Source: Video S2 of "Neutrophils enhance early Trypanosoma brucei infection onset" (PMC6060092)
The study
The authors let tsetse flies carrying Trypanosoma brucei bite the ears of mice, and examine which innate immune cells come to the bitten skin and what part neutrophils play in the early infection.

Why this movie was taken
It is one of two confocal recordings of immune cells and parasites in dissected ear skin. The other used freshly prepared tissue; this one was taken on prolonged observation outside the animal. The tissue is a separated ear dermal sheet from a LysM-GFP mouse, 90 h after bites of flies infected with T. b. brucei AnTat1.1E dsRed. Green: GFP in myeloid cells, strong in neutrophils (and monocyte-derived dendritic cells), intermediate in monocytes. Red: DsRed made by the trypanosomes. Blue: Hoechst 33342, DNA in nuclei. One panel with the three channels overlaid; 40x oil objective. Ten consecutive images cover about 8 min, so roughly 50 s apart if evenly spaced. No clock or scale bar is visible in the first and last frames.

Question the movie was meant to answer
How do the green myeloid cells and the red parasites behave in this tissue, and how do they relate to each other over the recording?

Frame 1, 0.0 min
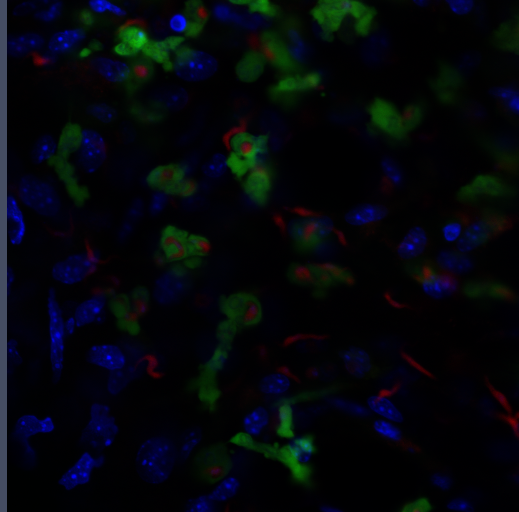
This is mouse ear dermis about four days after infected tsetse bites, where extracellular trypanosomes share the tissue with recruited myeloid cells. LysM-GFP marks those cells, brightest in neutrophils and monocyte-derived dendritic cells, so GFP alone cannot settle each identity. Trypanosomes normally swim by beating an attached flagellum, shielded by their variant surface glycoprotein coat; in other settings, antibody and complement help phagocytes capture them. The recording asks whether the two populations ignore, touch or engulf one another, in tissue that no longer has blood flow to deliver new cells.

Both parasite states already seem to be present. Slender, wavy DsRed trypanosomes lie free between cells, keeping the shape of intact parasites. Many GFP cells instead hold compact DsRed bodies ringed by GFP cytoplasm, some rounded and one bent into a hook, as if a long parasite were folded inside a vacuole. This suggests phagocytosis before filming began, although in a single optical plane a parasite just above or below a cell could look similar. Another parasite curves against the outside of a GFP cell that already contains a DsRed body. Several myeloid cells are stretched or lobed, probably migrating, among Hoechst-stained nuclei of mostly GFP-negative cells, probably including fibroblasts. Movement remains to be shown.

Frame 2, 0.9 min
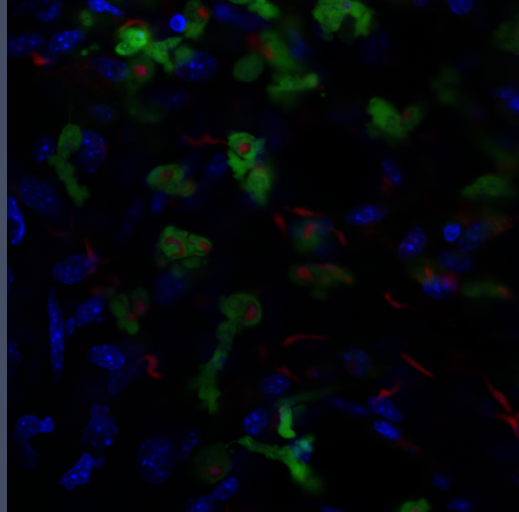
One trypanosome is still motile and stays in contact with a myeloid cell. The parasite that curved around this GFP cell now stretches away as a loose wave, touching the cell's edge with its thin, tapered tip, where a blunter end lay before. If it is one parasite, it has probably turned end for end by flagellar beating, which argues against a fixed attachment; with about 50 s between images a second parasite could also have taken its place.

Nearly all the other free trypanosomes keep the same position and bend. T. brucei in blood beats its flagellum about 18 times a second while swimming (PMC4752354), and in the study's recording of fresh tissue most free parasites shift between images. Entanglement in collagen could hold a parasite in place but not freeze its bends, so these are probably immobilised or dying in the excised tissue.

Some myeloid cells remain active: near the lower edge, one draws in a long arm while its opposite end spreads, as expected of actin-driven crawling. The hooked and rounded DsRed bodies stay enclosed by GFP cytoplasm, strengthening the case for earlier phagocytosis, but no new uptake is visible.

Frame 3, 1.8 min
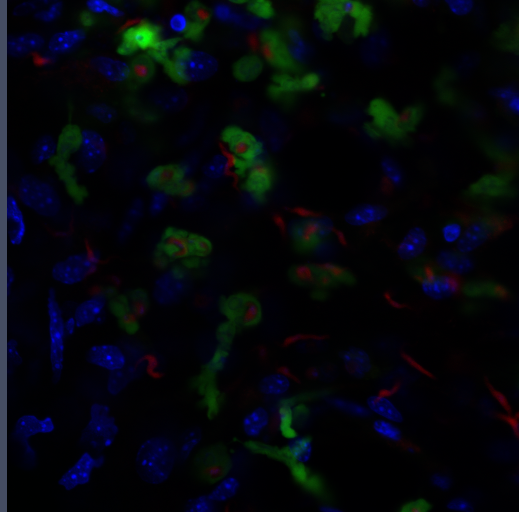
The motile trypanosome stays against its myeloid cell for another interval, but it is not held by a fixed end. Its body now lies in waves along the cell's flank, with the blunter end beside the cell's upper part and the tapered flagellar end pointing away along the flank. The tapered end was the one touching the cell at 0.9 min, so the parasite has probably turned around while staying close. The myeloid cell pushes out a broad new lobe beside the parasite's upper end while its internal DsRed body stays put. This could be the start of a phagocytic cup or ordinary crawling; the parasite remains outside.

Near the upper edge, a bright GFP cell gathers into a compact mass and its neighbour extends against a Hoechst-stained nucleus, while the cell near the lower edge keeps drawing its rear forward, so actin-driven shape change continues. The brightening probably reflects more cytoplasm in the focal plane, since new GFP would take longer to make and mature. The other free parasites keep their bends, supporting immobilisation. One enclosed body beside the hooked one dims, more likely by shifting out of focus than by digestion this quickly.

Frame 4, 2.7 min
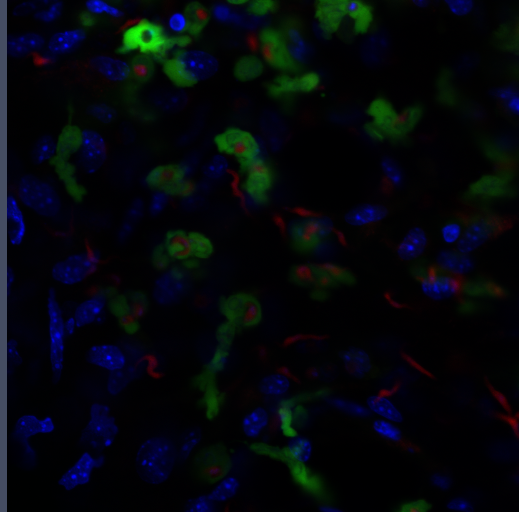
The trypanosome has come away from its myeloid cell, at least in this optical plane. Its whole wavy body has slid about half its length along its own axis, tapered flagellar end first, the usual forward swimming direction, and now lies across a dark gap from the cell, with its blunt end beside a GFP-negative cell's nucleus. A brief or sliding contact fits, with flagellar beating probably driving the shift, although the myeloid cell also withdrew cytoplasm from that side.

That cell now sends its lobe past the parasite's former position rather than around it, which favours crawling over a phagocytic cup. Its internal DsRed body stays within the reshaped cytoplasm, as ingested cargo would.

Near the upper edge, the brightest GFP cell spreads around a round GFP-poor space with a compact Hoechst-stained body at its edge, perhaps a vacuole with DNA-rich debris or part of its own nucleus; its neighbour draws in its extension. Toward the right edge, a GFP cell carrying DsRed cargo moves up to a DsRed parasite beside a Hoechst-stained nucleus. The hooked body remains enclosed and the other free parasites still hold their bends, so motility persists in only a minority.

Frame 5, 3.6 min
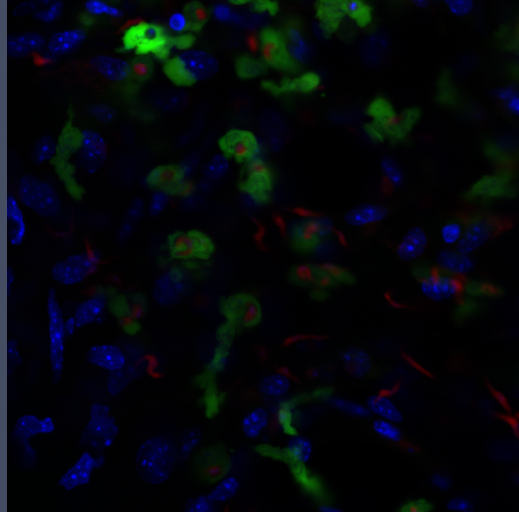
The motile trypanosome has now left its myeloid cell altogether, so their contact ended in escape rather than uptake. Assuming it is the same wavy parasite, it has moved about one body length into the dermis and lies beside other free trypanosomes that still hold their bends. Flagellar swimming explains this better than tissue drift, because its neighbours stay put. Such small net progress suggests weak or obstructed swimming, though the path between images is unknown.

The myeloid cells do not visibly pursue it. The upper of two adjoining cells, each with DsRed cargo, draws in its lobe and rounds, while the lower one spreads slightly toward the vacated space.

Myeloid cells close in on other parasites instead. Toward the right edge, the cargo-bearing GFP cell keeps advancing, and a DsRed parasite now stretches from the Hoechst-stained nucleus to a second patch of GFP cytoplasm. Near the top, a DsRed body that lay along the edge of a GFP cell at 0.0 min now sits in a notch of its cytoplasm. This could be an early phagocytic cup, or the cell flowing over a parasite at another depth. The hooked body remains enclosed.

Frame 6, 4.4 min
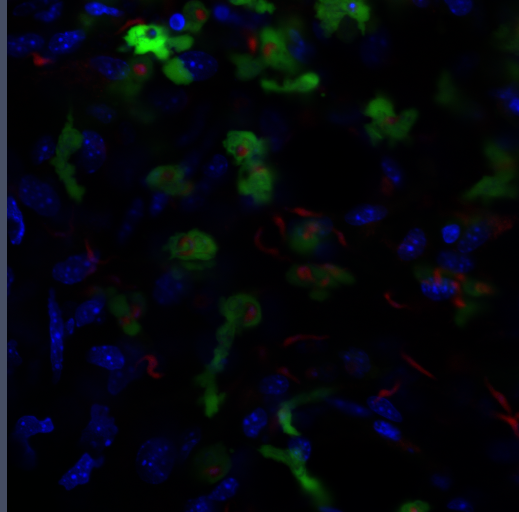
The motile trypanosome keeps bending but has almost stopped making headway. Its body has gone from a tight wave to an open arc, shifting only about a fifth of its length, with its lower end swung outward, while the free parasites beside it hold their bends. A flagellum working against collagen fibres, or a weakening parasite, could bend the body this way without net travel; 50 s sampling cannot separate these. No myeloid cell reaches for it, including the DsRed-containing GFP cell nearby.

The two adjoining cells it left remain active: the upper one puts out a faint lobe on the side away from its DsRed body, and the lower one draws in its tail and broadens. Both keep their cargo, and the hooked body stays enclosed while its host reshapes around it.

Toward the right edge, the DsRed parasite beside the Hoechst-stained nucleus no longer appears as one streak. It shows as separate bodies with little GFP over them, the lowest pressed against the second patch of GFP cytoplasm. It may be breaking up under phagocyte attack, or bending in and out of the focal plane. The neighbouring GFP cell's DsRed body moves with its host, as carried cargo would.

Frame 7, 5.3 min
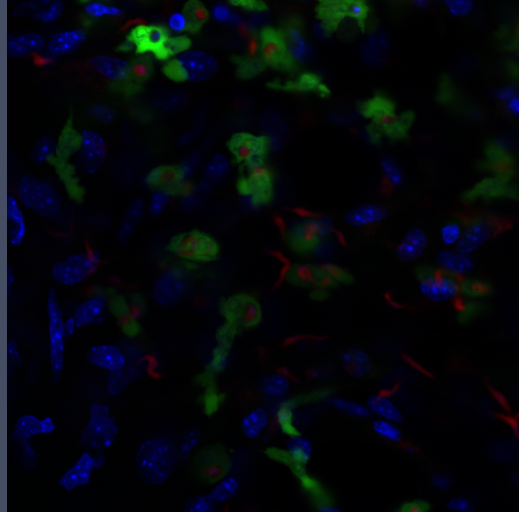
The motile trypanosome is moving again and has reached a second myeloid cell, so its stall at 4.4 min was only a pause. Assuming it is the same parasite, its open arc has shifted by roughly half a body length and become a sharp kink, with the bend against the tip of a GFP cell that already holds DsRed cargo. Its free neighbours stay put, so flagellar beating explains this better than drift. The phagocyte has not changed its outline or extended a cup, so this looks like a parasite-driven encounter rather than pursuit.

Near the top, a DsRed body seems to be completing a different passage. It lay along a GFP cell's edge at 0.0 min, was notched into it at 3.6 min and is now ringed by its cytoplasm. Engulfment fits, though the cell could have spread over a parasite at another depth. Toward the right edge, the DsRed fragment against the second patch of GFP cytoplasm enlarges and brightens.

Other myeloid cells keep crawling. The elongated cell near the top draws in its thin rear and pushes small knobs from the opposite end. The hooked body's host flattens but keeps it enclosed, with no visible digestion or release.

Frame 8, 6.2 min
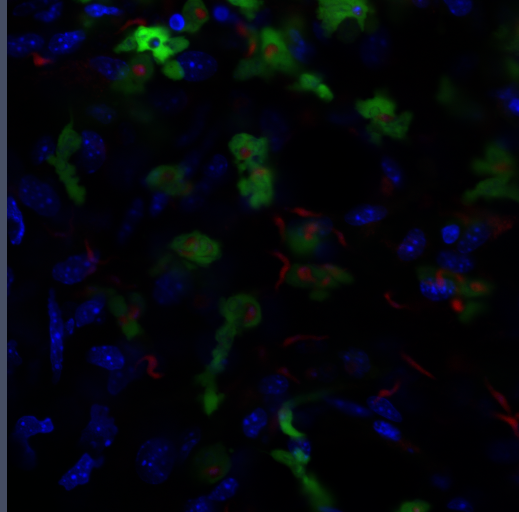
The elongated myeloid cell near the top has completed a crawling step: its thin rear is almost gone, and its body is now a compact two-lobed mass whose front has moved slightly ahead. Actin-driven protrusion followed by myosin-driven rear contraction probably produces this, although part of the tail may have left the focal plane. It carries no visible DsRed cargo.

The motile trypanosome stays at the second myeloid cell, but its sharp kink has relaxed into a smoother curve. This favours a phase of the flagellar beat over lasting buckling. The phagocyte still extends no cup, so contact alone does not trigger visible uptake here.

Elsewhere, two parasites are changing beside myeloid cells. Near the top, a faint GFP process appears along a DsRed parasite that lay outside the cell with the newly ringed body. Toward the right edge, the DsRed fragment compacts into a bright rounded body against GFP cytoplasm but not inside it. The first could be the start of a phagocytic cup; the second, a parasite rounding up as it is attacked or turning end-on. The hooked body's host spreads faint cytoplasm behind it, keeping its cargo enclosed.

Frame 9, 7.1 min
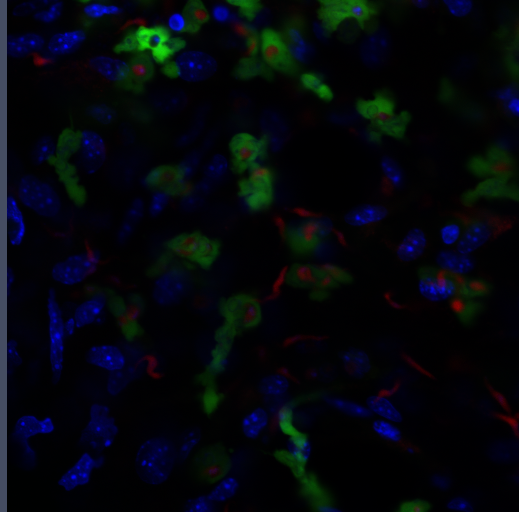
A myeloid cell now appears to be embracing a parasite near the top. GFP cytoplasm flanks the lower half of a wavy DsRed parasite on both sides, where at 4.4 min there was almost none, while the upper half stays free. This is the shape expected of a phagocytic cup advancing along a long target, although a cell rising into the focal plane could look similar.

The motile trypanosome slides along the second myeloid cell. It has shifted with its tapered flagellar end leading: the blunt end has drawn down to the phagocyte's edge, while the tapered end now reaches toward a third DsRed-containing GFP cell. Continued flagellar beating is the likely cause, since nearby free parasites keep their positions and bends. The phagocyte barely changes shape and forms no cup.

Near the lower edge, the crawling cell keeps advancing and its GFP-positive neighbour extends to meet it over a Hoechst-stained nucleus. The hooked body's host pushes out a blunt corner on the side away from its cargo, so carrying cargo does not stop reshaping. The rounded DsRed body toward the right edge grows brighter and rounder beside its myeloid cell.

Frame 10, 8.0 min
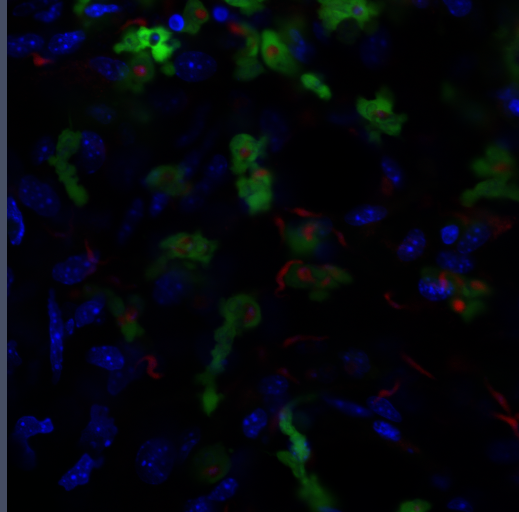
The motile trypanosome has backed away from the third GFP cell and now curls closely around the end of the second myeloid cell. Its blunt part arches over the cell's tip while its tapered end has drawn back. T. brucei can reverse its beat and swim backward (PMC4752354), which would explain this; adhesion, perhaps through bound antibody or complement, could prolong the contact. The phagocyte keeps nearly the same outline, so this remains external contact.

Near the top, GFP cytoplasm has thickened around the lower half of the other wavy parasite, whose DsRed there is now largely masked while its upper half remains free and bright. This fits partial engulfment better than simple contact, but one optical plane cannot prove enclosure. The DsRed body beside it, at the edge of its cell at 0.0 min, stays fully ringed. Toward the right edge, the rounded DsRed body has become the brightest in the field, still only partly bordered by GFP cytoplasm.

The cell near the lower edge has drawn its rear forward by about one trypanosome length in eight minutes. Myeloid cells therefore stay mobile and probably take up parasites that have stopped swimming, while the one motile parasite escapes capture.

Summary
The bitten dermis holds LysM-GFP myeloid cells and extracellular DsRed trypanosomes. Many GFP cells already contain compact DsRed bodies at 0.0 min, suggesting earlier phagocytosis, and largely retain them to 8.0 min. Myeloid cells probably crawl and reshape by actin-driven protrusion and myosin-driven contraction: one near the lower edge draws its rear forward by about one trypanosome length in 8 min, one near the top shortens from a thin strip (4.4 min) to a compact mass (6.2 min), and the hooked body's host repeatedly changes outline. A cargo-bearing cell with a long tail barely moves.

Most free trypanosomes hold their bends throughout, so they are probably immobilised or dying; in the study's recording of fresh tissue, most shift from image to image. One apparently motile parasite touches a myeloid cell from 0.0 to 1.8 min and separates at 2.7 min. It meets a second cell at 5.3 min and curls around it at 8.0 min. Linking these positions assumes one parasite. Neither contact ends in visible uptake.

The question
The movie answers partly. Myeloid cells remain active while parasite motility is reduced, and many apparently contain parasites (0.0 to 8.0 min). The one motile parasite touches two cells (0.0 to 1.8 and 5.3 to 8.0 min) and is engulfed by neither, with no directed pursuit.

Three encounters with other parasites look like uptake in progress. Near the top, a DsRed body at a GFP cell's edge at 0.0 min is ringed by cytoplasm from 5.3 min. Beside it, GFP cytoplasm appears along another parasite at 6.2 min and flanks its lower half by 7.1 to 8.0 min. Toward the right edge, GFP cells reach a DsRed parasite by 3.6 min, and it appears as separate bodies at 4.4 min; one becomes bright and round (6.2 to 8.0 min) beside, not clearly inside, GFP cytoplasm. A single plane, 50 s sampling and broad LysM-GFP expression leave internalisation, attraction and neutrophil identity unresolved. Excised tissue may also differ from living skin.

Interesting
1. The brightest GFP cell near the top carries a compact Hoechst-bright body, visible from 0.0 min and inside a round GFP-poor space from 3.6 min. It could be ingested apoptotic or parasite DNA, or part of its own nucleus. Low confidence; z-stacks with cleaved-caspase-3 and membrane staining would test it.

2. Cargo-bearing cells differ in motility: one pair and the hooked body's host reshape, while the long-tailed cell stays nearly still. The difference itself is clear, but its cause is unknown: cell type, viability or phagosome maturation could matter. Ly6G, CD64 and CD11c labelling with a viability dye and longer tracking could separate these.

3. The parasites showing uptake-like changes were not swimming, while the swimmer escaped. Motility may protect by sweeping surface antibody to the flagellar pocket for removal, as proposed for bloodstream forms (PMC5125712), or simply by breaking contact; dying parasites may also expose other signals. With three candidates and one swimmer, confidence is low. Fast volumetric imaging with viability dyes, and blocking of Fc or complement receptors, would test these.

